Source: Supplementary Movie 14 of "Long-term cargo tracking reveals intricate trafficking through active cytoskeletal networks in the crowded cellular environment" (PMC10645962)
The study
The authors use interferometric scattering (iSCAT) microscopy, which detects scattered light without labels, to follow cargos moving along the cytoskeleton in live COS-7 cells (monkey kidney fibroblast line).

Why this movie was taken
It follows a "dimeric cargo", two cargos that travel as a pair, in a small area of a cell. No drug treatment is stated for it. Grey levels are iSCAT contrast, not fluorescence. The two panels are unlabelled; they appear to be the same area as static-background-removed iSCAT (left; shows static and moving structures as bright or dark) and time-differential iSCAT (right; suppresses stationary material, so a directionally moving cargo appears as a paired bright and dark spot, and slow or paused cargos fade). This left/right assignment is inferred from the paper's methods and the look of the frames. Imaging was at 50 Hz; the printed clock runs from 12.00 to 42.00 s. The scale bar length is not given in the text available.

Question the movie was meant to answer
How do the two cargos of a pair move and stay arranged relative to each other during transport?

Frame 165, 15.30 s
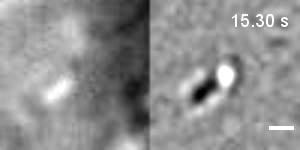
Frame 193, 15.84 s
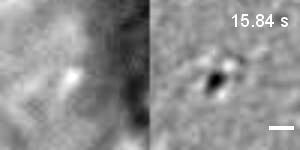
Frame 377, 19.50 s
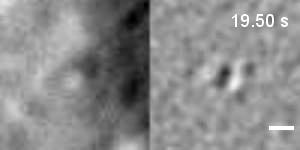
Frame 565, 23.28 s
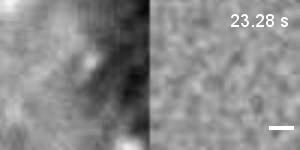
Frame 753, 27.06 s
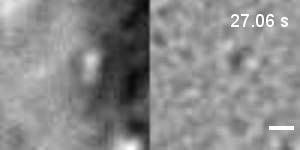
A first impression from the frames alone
Outward and return runs both hesitate at about the same intermediate place. Seen in frames: after its first jump the cargo stands as a rod at about 15.2-15.6 s. On the return, more than twenty seconds later, the leading time-differential spot slows at 37.68-37.74 s at nearly the same place. The static-background-removed view shows the body there at 38.16 s, before it jumps on to the original parking site. The notes record both events but not that their positions coincide. Established knowledge: filament crossings, obstacles and docking sites can make cargos pause. Inference: a fixed feature of the track, such as a microtubule or actin crossing or a contact with an organelle or ER tubule, may stop the pair in both directions. A random motor stall would not be expected to recur at one place. Only two passages are available, so coincidence is possible.

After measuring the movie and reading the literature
Outbound pause, only a brief slowing on return
A pair of linked cargos stopped for about half a second on its one outward trip, but on its one return trip it only slowed for under a fifth of a second near there, so the movie does not show a fixed stopping point that works in both directions.

The first reader proposed that a pair of linked cargos hesitated at one intermediate place both outbound and returning, and that a fixed feature of the track might stop it. The movie has one pair and one passage each way. No filament or organelle is labelled, so cause cannot be tested here.

The outbound half is right. In 1 of 1 outbound passages the pair stands at 542 +/- 21 nm along the route for about half a second (15.12-15.66 s), then moves to a longer stop near 705 nm.

The return half is much weaker. In 0 of 1 return passages does the pair stop there. It waits at 866 nm, which the same tracker detects, then runs steadily at about 0.63 um/s from 37.56 to 38.10 s, leaving one sampled frame within 40 nm of the outbound pause against ten. When slowing was reported, at 37.68-37.74 s, the spot is about 200 nm short of the site and moving normally.

The panels explain part of the impression. The right one is a difference that looks half a second ahead, so its spot at 37.68 s and the left-panel body at 38.16 s show about the same moment, not two events.

Several measurements go against a flat denial. From 38.10 to 38.28 s the spot slows to roughly 0.3-0.4 um/s at 490-440 nm, then jumps on. It dims and changes shape at the same time, but the authors' own fits also bunch near there (Supplementary Fig. 19b), so some slowing is likely. I tracked the rod's centre outbound and probably the front cargo on return; comparing pair centres would bring the dip close to the outbound pause, with roughly 1-4 frames inside the window, still below ten. A random point on the route would fall within 104 nm of the pause 29% of the time.

A second cargo crosses the same distance without pausing at 0.8-1.0 um/s. It runs about 80-100 nm to one side, however, so it may use another track, and it is lost near 400 nm. It is weak evidence.

The paper uses this movie for the U-turn; the passages read do not discuss the pause. The Peer Review File was not opened. Size-dependent pausing at microtubule crossings (PMC5482975) and direction-dependent slowing at obstacles (PMC6579510) are published.

What remains is one ordinary outbound pause and one brief return slow-down within the pair's own length of it. That neither shows nor excludes a shared feature, and a stop in both directions is not seen.

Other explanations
1. A fixed feature (filament crossing, organelle or ER contact) hinders cargos both ways, about 0.15. For: the dip lies 50-100 nm from the outbound pause, nearer if pair centres are compared, and the authors plot dense dots there. Against: no stop on the return; the slow-down lasts about 0.18 s against 0.54 s.

2. A feature that hinders mainly outbound traffic, about 0.15. Fits the data, but rests on one outbound passage.

3. Tracking or brightness effect makes the return dip entirely, about 0.05 as a separate account of the whole finding. For: peak drop and shape change. Against: the authors' independent fits also bunch there.

Chance coincidence is part of the best explanation: a random point on the 153-866 nm route falls within 50 nm of 542 with probability 0.14, and within 104 nm with 0.29.

Stage drift is unlikely: about 3 nm over the left part.

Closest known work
Nearest opened: PMC5482975 (passages): endolysosomes pause at tight microtubule intersections, depending on size; mean pause about 6 s. Same: temporary place-linked pauses. Differs: crossings imaged; no two-way test on one cargo in the passages read.

PMC10645962 (opened, source): a pair stops twice at one obstacle, approached from the same side, and another is delayed at an inferred intersection.

PMC6579510 (passages): anterograde but not retrograde mitochondria shift to slow movement near stationary mitochondria in zebrafish axons; a direction-dependent obstacle effect.

PMC9718525 (passages): NPY organelles slow and pause at synapses.

Abstracts only: PMC7873188 (pauses at microtubule ends), PMC12937800 (pauses as active motor states).

Left as new: nothing established; only an unproven single example of one cargo pair slowing near the same place both ways.

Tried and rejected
Local-peak tracking failed once the outbound spot dimmed (false jumps at 16.68 and 16.74 s); not used. The second cargo's track after 39.36 s is unreliable (peak about 20, noise sd about 7), so its apparent slowing at 440-475 nm in a check, which would favour a fixed site, is neither counted for nor excluded. Whole-movie median background left residue near 300-400 nm, so tracks were repeated with local backgrounds. Drift and duplicated frames were rejected. My earlier statement that the second cargo met the reader's refutation criterion is withdrawn because of its sideways offset; the label artefact is withdrawn because the authors' fits also bunch near the site. Not done: a two-cargo fit on the return, and the full 50 Hz data.

